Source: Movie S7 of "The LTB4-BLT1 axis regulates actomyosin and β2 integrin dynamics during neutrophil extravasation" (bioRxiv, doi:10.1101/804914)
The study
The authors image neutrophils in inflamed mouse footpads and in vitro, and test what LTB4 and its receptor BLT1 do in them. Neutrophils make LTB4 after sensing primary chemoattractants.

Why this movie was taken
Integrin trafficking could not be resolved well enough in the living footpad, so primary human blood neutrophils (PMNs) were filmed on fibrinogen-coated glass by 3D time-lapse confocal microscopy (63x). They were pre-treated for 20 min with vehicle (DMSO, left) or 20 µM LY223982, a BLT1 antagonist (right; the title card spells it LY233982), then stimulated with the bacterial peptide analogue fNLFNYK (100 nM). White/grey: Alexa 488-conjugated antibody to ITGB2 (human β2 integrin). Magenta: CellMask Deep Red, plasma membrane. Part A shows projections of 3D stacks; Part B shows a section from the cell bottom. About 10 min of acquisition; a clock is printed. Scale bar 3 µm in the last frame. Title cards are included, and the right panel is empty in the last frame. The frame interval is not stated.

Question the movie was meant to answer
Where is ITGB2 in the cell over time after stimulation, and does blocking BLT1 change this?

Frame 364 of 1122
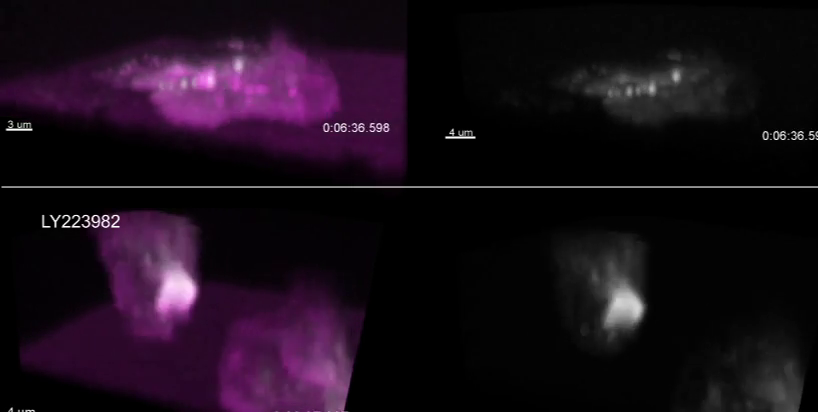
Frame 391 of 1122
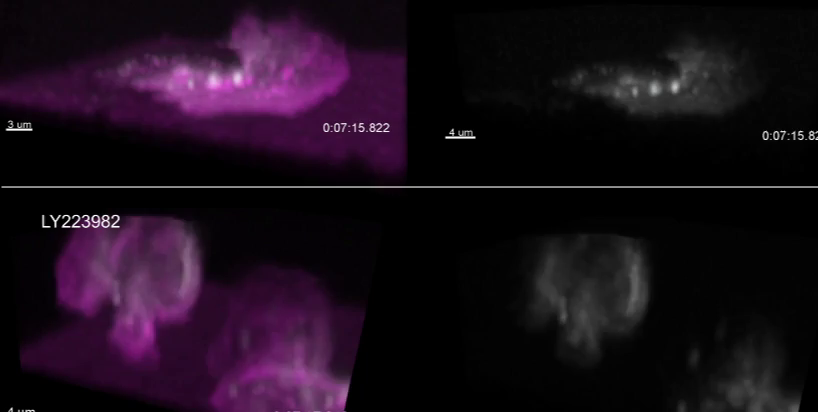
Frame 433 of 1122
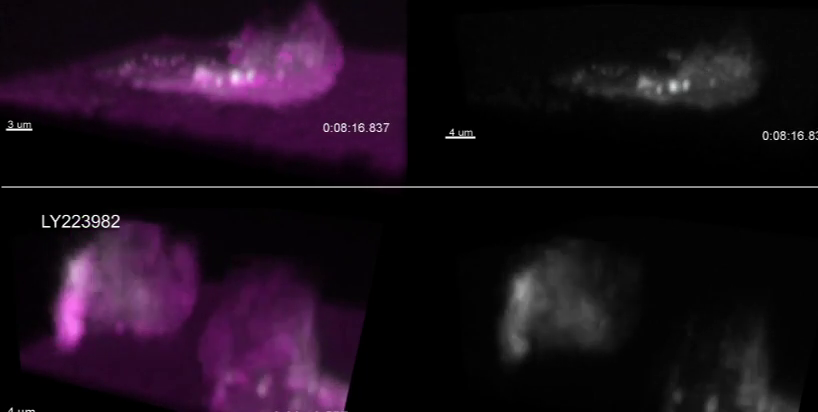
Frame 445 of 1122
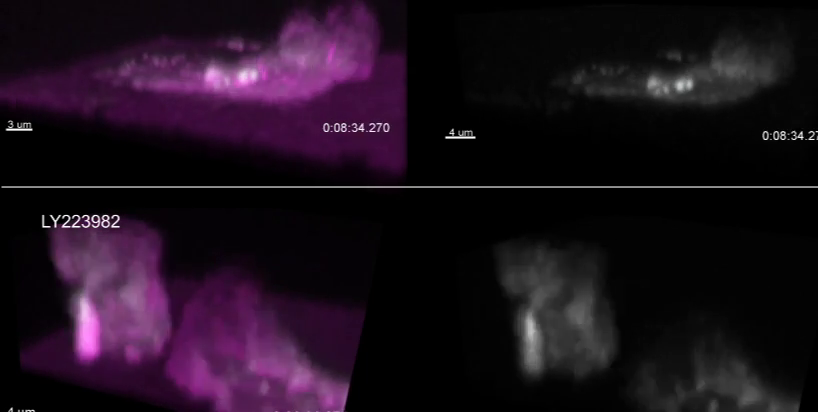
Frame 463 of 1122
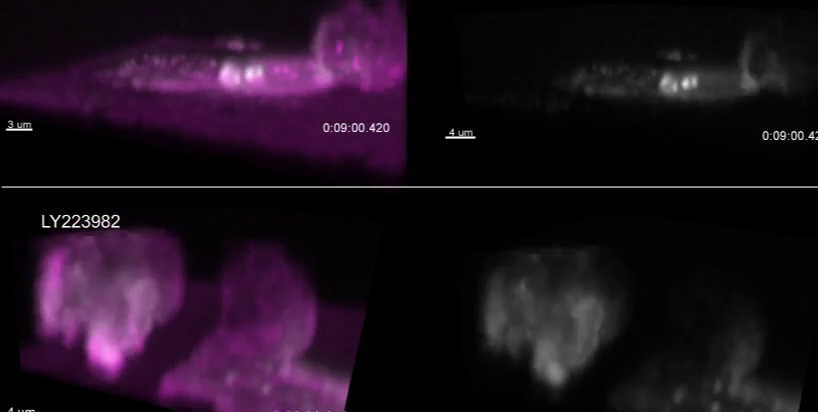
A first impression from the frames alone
Bright ITGB2 spots coincide with CellMask-rich bodies, beside CellMask-rich puncta carrying little ITGB2. Seen: from about 6:37 to 9:17 several of the brightest ITGB2 spots sit in or beside CellMask-dense spots. Other CellMask-dense puncta near them or in the sheet have little ITGB2 (for example at 6:37, 7:07 and 7:50). Established: a flat adhesion patch enriches integrin without necessarily enriching lipid dye, whereas endosomes, folds or stacked membrane enrich both. Inference: the row is probably at least partly internalised membrane sorted into ITGB2-rich and ITGB2-poor compartments, rather than a line of adhesions. This discriminates between two readings the notes leave open. Local thickness and projection overlap could mimic it.

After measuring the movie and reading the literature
Integrin and membrane-dye spots look mostly separate
In one crawling human neutrophil, the movie alone cannot show whether bright integrin spots are also rich in membrane dye, because its colours mix the two labels; a green-and-magenta figure of apparently the same cell suggests mostly separate spots, and the authors already call the integrin spots vesicles.

The tests the inference needs cannot be run here: surface quenching on this cell, endosome markers and raw z-profiles. The one test that could be run, separating the two labels in the movie, was undecided.

A vehicle-treated neutrophil spreads, forms an ITGB2 ring, then crawls away. As the ring breaks up, a row of bright ITGB2 spots appears between lamella and cell body and persists to the end. The first reader saw these spots coincide with CellMask-rich bodies and inferred internal membrane sorted into integrin-rich and integrin-poor compartments.

The row is real, and CellMask-rich puncta are visible. Coincidence is not established. ITGB2 is drawn white, so each spot also brightens red and blue and looks pink-white on labelled membrane. Subtracting green gives a CellMask dip in 3 of 3 tracked spots; screen-type decoding gives enrichment in the same 3 of 3. The number of ITGB2-poor CellMask puncta also depends on the rule: 95% of 96 detections, or 46% of 228. The scatter of red against green does not fix the rule and bends away from pure addition. Nor is "beside" a measured association: under additive decoding, spots have no more near CellMask neighbours than shifted controls.

Supplementary Fig. S2G leans one way. By geometry it shows the same cell from above (inference), in green and magenta. Three of three bright row spots look lime green, one with a whitish edge, and separate magenta puncta lie nearby. A near-white spot in the LY223982 cell suggests that overlap would have shown. This was judged by eye. I put mostly separate structures at about 65%, for this cell only.

Are the ITGB2 spots internal? CellMask does not tell us. The paper says so: Fig. 4E marks this row with vesicle arrowheads, and the text has vesicles internalising from the rear. The spots barely move for 40-50 s, then shift roughly 3 um over the glass while the trail stays fixed, which argues against fixed adhesions. Against internalisation, they lie in the bottom section, and quenching of other vehicle cells found clusters largely at the surface. Sliding surface clusters remain a serious rival.

LFA-1 in EEA1-positive endosomes at the rear of T cells is published. What is left as new is only an unproved separation of two labels in one cell. Live quenching, EEA1 and Rab11 markers, and z-profiles from the raw two-channel stack would settle it.

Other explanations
1. Surface ITGB2 clusters or sliding adhesions at the rear (about 40%; a rival to internalisation, not to separateness). For: spots are in the bottom section, arise as the ring breaks up, and are nearly still for 40-50 s; in other vehicle cells the paper found clusters largely at the plasma membrane and quenched from outside. Against: later movement over the glass. Needs live quenching; cannot be run here.
2. True co-enrichment in endosomes or folded membrane (about 30%). For: 3 of 3 spots under screen decoding, strongest in spot B (17 of its 43 frames near red saturation); whitish edge of one spot in S2G. Against: lime-green cores in S2G.
3. Thickness or projection overlap: could brighten magenta near the largest spot. Discrete magenta puncta in mid-sections are not explained by it. Needs raw z-profiles; cannot be run.
4. Channel misregistration: 1-3 px is present and could produce or hide coincidence at that scale; it cannot make the 12-15 px gaps at frame 391.
5. Codec chroma subsampling and clipping: limits CellMask detail to about 2 px (inference); 8% of bright detections are near red saturation.

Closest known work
Nearest: the source preprint 10.1101/804914 (opened): same row, read as internalised vesicles. Left over: a comparison of CellMask and ITGB2 content spot by spot, which the movie cannot settle.
PMC3372505 (opened): LFA-1 internalisation and LFA-1/Gaq/EEA1 vesicles near the nucleus and trailing edge of T cells on ICAM-1. Same: beta2 integrin endosomes at the rear. Differs: cell type, ligand, no membrane dye.
PMC10200693 (passages opened): immobile integrin clusters within ESCRT structures left behind by dendritic cells and macrophages. Differs: not formed by blood neutrophils there, and immobile.
PMC7070051 (abstract opening only): integrin beta3 endocytosed from podosome-like adhesions and sorted into endosomes.
Fabbri et al. 2005 (cited by the source, not opened).

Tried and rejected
Reading coincidence from the merge: additive and screen decoding give opposite signs. Finding the blending rule from the R-versus-G scatter: undecided. Testing "beside" against shifted controls: no association under additive decoding, and fewer near neighbours than controls. A check returned nothing and was replaced by a check. Movie S6 has no membrane dye. Figure files were not readable as pixels, so S2G was judged by eye. Searches found no neutrophil paper comparing beta2 integrin spots with membrane-dye puncta; they cover open titles and abstracts only.

